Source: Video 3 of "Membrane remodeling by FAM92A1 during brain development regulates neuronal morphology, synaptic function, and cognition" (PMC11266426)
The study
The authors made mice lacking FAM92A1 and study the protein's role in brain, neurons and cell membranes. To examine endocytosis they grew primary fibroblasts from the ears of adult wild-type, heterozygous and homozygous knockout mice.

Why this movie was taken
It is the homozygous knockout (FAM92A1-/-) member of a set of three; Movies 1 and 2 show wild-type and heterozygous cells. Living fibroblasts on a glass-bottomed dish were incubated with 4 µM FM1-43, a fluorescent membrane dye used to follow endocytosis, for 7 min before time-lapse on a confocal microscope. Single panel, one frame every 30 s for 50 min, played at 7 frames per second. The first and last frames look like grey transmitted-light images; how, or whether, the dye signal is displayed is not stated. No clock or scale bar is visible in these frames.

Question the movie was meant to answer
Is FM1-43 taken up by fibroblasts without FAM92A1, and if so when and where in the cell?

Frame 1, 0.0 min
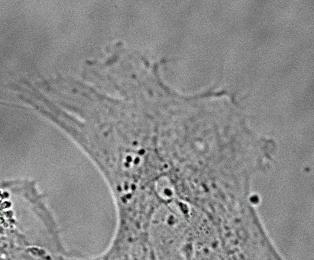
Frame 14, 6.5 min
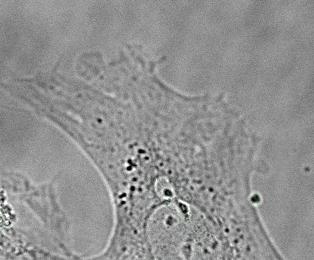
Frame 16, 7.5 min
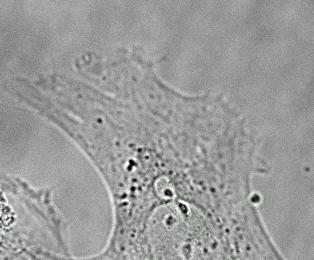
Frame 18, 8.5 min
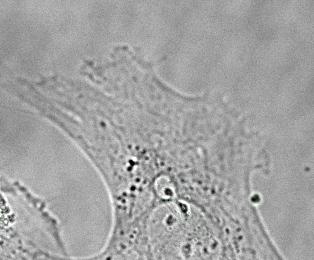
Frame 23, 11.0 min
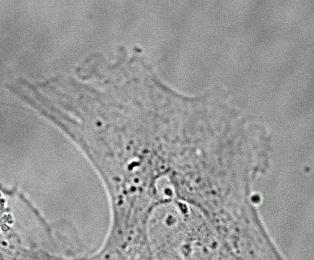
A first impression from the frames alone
The expected surface stage of FM1-43 labelling is missing as well as internal puncta. Frames: no FM1-43 tint appears over the lamella, ruffles or taut edges at any time; the only tint lies over the nucleus and beside the clear compartment. Established: FM1-43 inserts into the outer leaflet and should label the plasma membrane before, and independently of, endocytosis. Inference: an endocytosis defect alone would leave the surface labelled, or even more labelled. The missing surface signal therefore points to a display threshold, focal plane, dye delivery or washout, or a change in how the dye partitions into this membrane. This affects how the whole knockout result is read.

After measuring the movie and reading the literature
No visible surface dye: uninterpretable, not knockout-specific
The one filmed knockout cell shows no green dye on its thin edges, but the one filmed half-dose cell shows none on its thin front either and the three movies are not shown on a common green scale, so the missing colour cannot tell us whether knockout membrane binds the dye.

The decisive data are not available: without raw fluorescence or acquisition settings, the cause of the missing surface colour is untested. What follows covers one filmed cell per genotype.

FM1-43 labels the outer plasma membrane before endocytosis carries it inside (established). A cell that only fails to endocytose should keep a stained surface. The first reader saw none in the knockout, and that is right: lamella, taut margin and ruffle have exactly zero green contrast in 100 of 100 frames, while the same measure finds a faint nuclear-region tint in 27.

The controls split. The heterozygous lamella is also blank, 0 of 100 frames, though its nucleus region is green in all 100. The wild-type lamella is above background in 100 of 100, by 2-7 units, although its upper cell body is so in only 48 and the bare glass also greens. So the blank lamella is not specific to the homozygous knockout. A gene-dose effect would fit these three cells, but so would unequal displays.

I tested compression and it falls short. Chroma coding erases a uniform label of 1.4 units or less but keeps 2.07 or more in 10 of 10 frames, so a label at typical wild-type strength would have been seen. Thin edges are harder, needing peaks of 4-12 units. Something else must differ: display gain or black level, focus, dye loading, or real binding. The green floors do differ, 0, 3 and 3 rising to about 9-12, and green is weak throughout the knockout movie. I put display or optics at about 0.70, delivery or loss at 0.20 and genotype-dependent binding at 0.10.

Fig. 7f argues against a complete inability to label: one knockout cell has puncta and a green stripe by a margin, and none of the three cells shown has a continuous rim. Whether that stripe is surface dye is unknown. Methods describe 7 min loading with no wash in the passages read. Supplementary Fig. 6 and the Reporting Summary add no FM1-43 settings.

The observation stands. The inference holds only as a caution. A practical consequence is narrower: Fig. 7i follows a dark dot in the heterozygote, and dark spots sampled at that lamella tip read background green in 10 of 10 printed frames, so dye in it is not demonstrable from this movie. The knockout object is a nearly stationary dark bead with faint tint. The still-image measurements, 12 cells per group, carry the uptake claim better. A cold surface-binding pulse at matched settings would decide.

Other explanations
1. Less dye delivered to, or retained by, this dish/cell, including an unreported wash: about 0.20. For: faint green everywhere. Against: Methods give the same 4 uM, 7 min loading and mention no wash in the passages read. Not testable with one cell.
2. Genotype lowers FM1-43 binding to the membrane: about 0.10, of which about 0.05 specific to the knockout. For: wild type 100 of 100 frames positive, heterozygote and knockout 0 of 100, so a gene-dose effect fits these three cells. Against: n = 1 each, unequal displays, and the Fig. 7f heterozygote and knockout cells carry dye. No surface-binding test exists.
3. Endocytosis defect with normal surface label: compatible with the best explanation and neither supported nor refuted here.
4. Compression alone: rejected for a uniform label at typical wild-type strength; still possible for a weak label or thin edge.

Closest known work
PMC11266426 (source, opened): same cells and dye; reduced uptake, no surface label.
PMC6538584 (passages opened): nearest method; FM-dye signal in plasma membrane and internal regions plotted separately over time, in outer hair cells with local perfusion. That is the comparison missing here.
PMC1779769 (passages opened): FM1-43 also enters neurons through mechanosensitive channels, so FM signal is not only endocytosis.
PMC9861983 (opening passages): Piezo1-dependent FM1-43 retention.
PMC4712783 (opened): GRAF1 at the leading edge; word search found no FM dye.
PMC12269497 (abstract only): FAM92A BAR lipid binding.
Left as new: only the caution about these overlays. None of the six searches retrieved a report of altered FM1-43 surface binding in FAM92A1-null cells.

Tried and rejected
Compression as the sole cause: failed my own test for uniform labels of 2.07 units or more. Temporal luma noise as a chroma-free proxy: lamella 4.02 against background 3.69-3.86, nucleus 7.91; the slight lamella excess could be hidden fluorescence or texture/motion, so unused. Frame averaging: lamella chroma is zero in all frames. Sharpness as focus test: knockout and heterozygote about 38-53, wild type about 148-191, confounded by contrast and content; focus stays inference. Fig. 7f viewed only, not measured. Automatic tracking of the heterozygote dot jumped at frame 5 and landed on different dark spots in some early frames; every spot it picked in the 10 printed frames read 3.0.

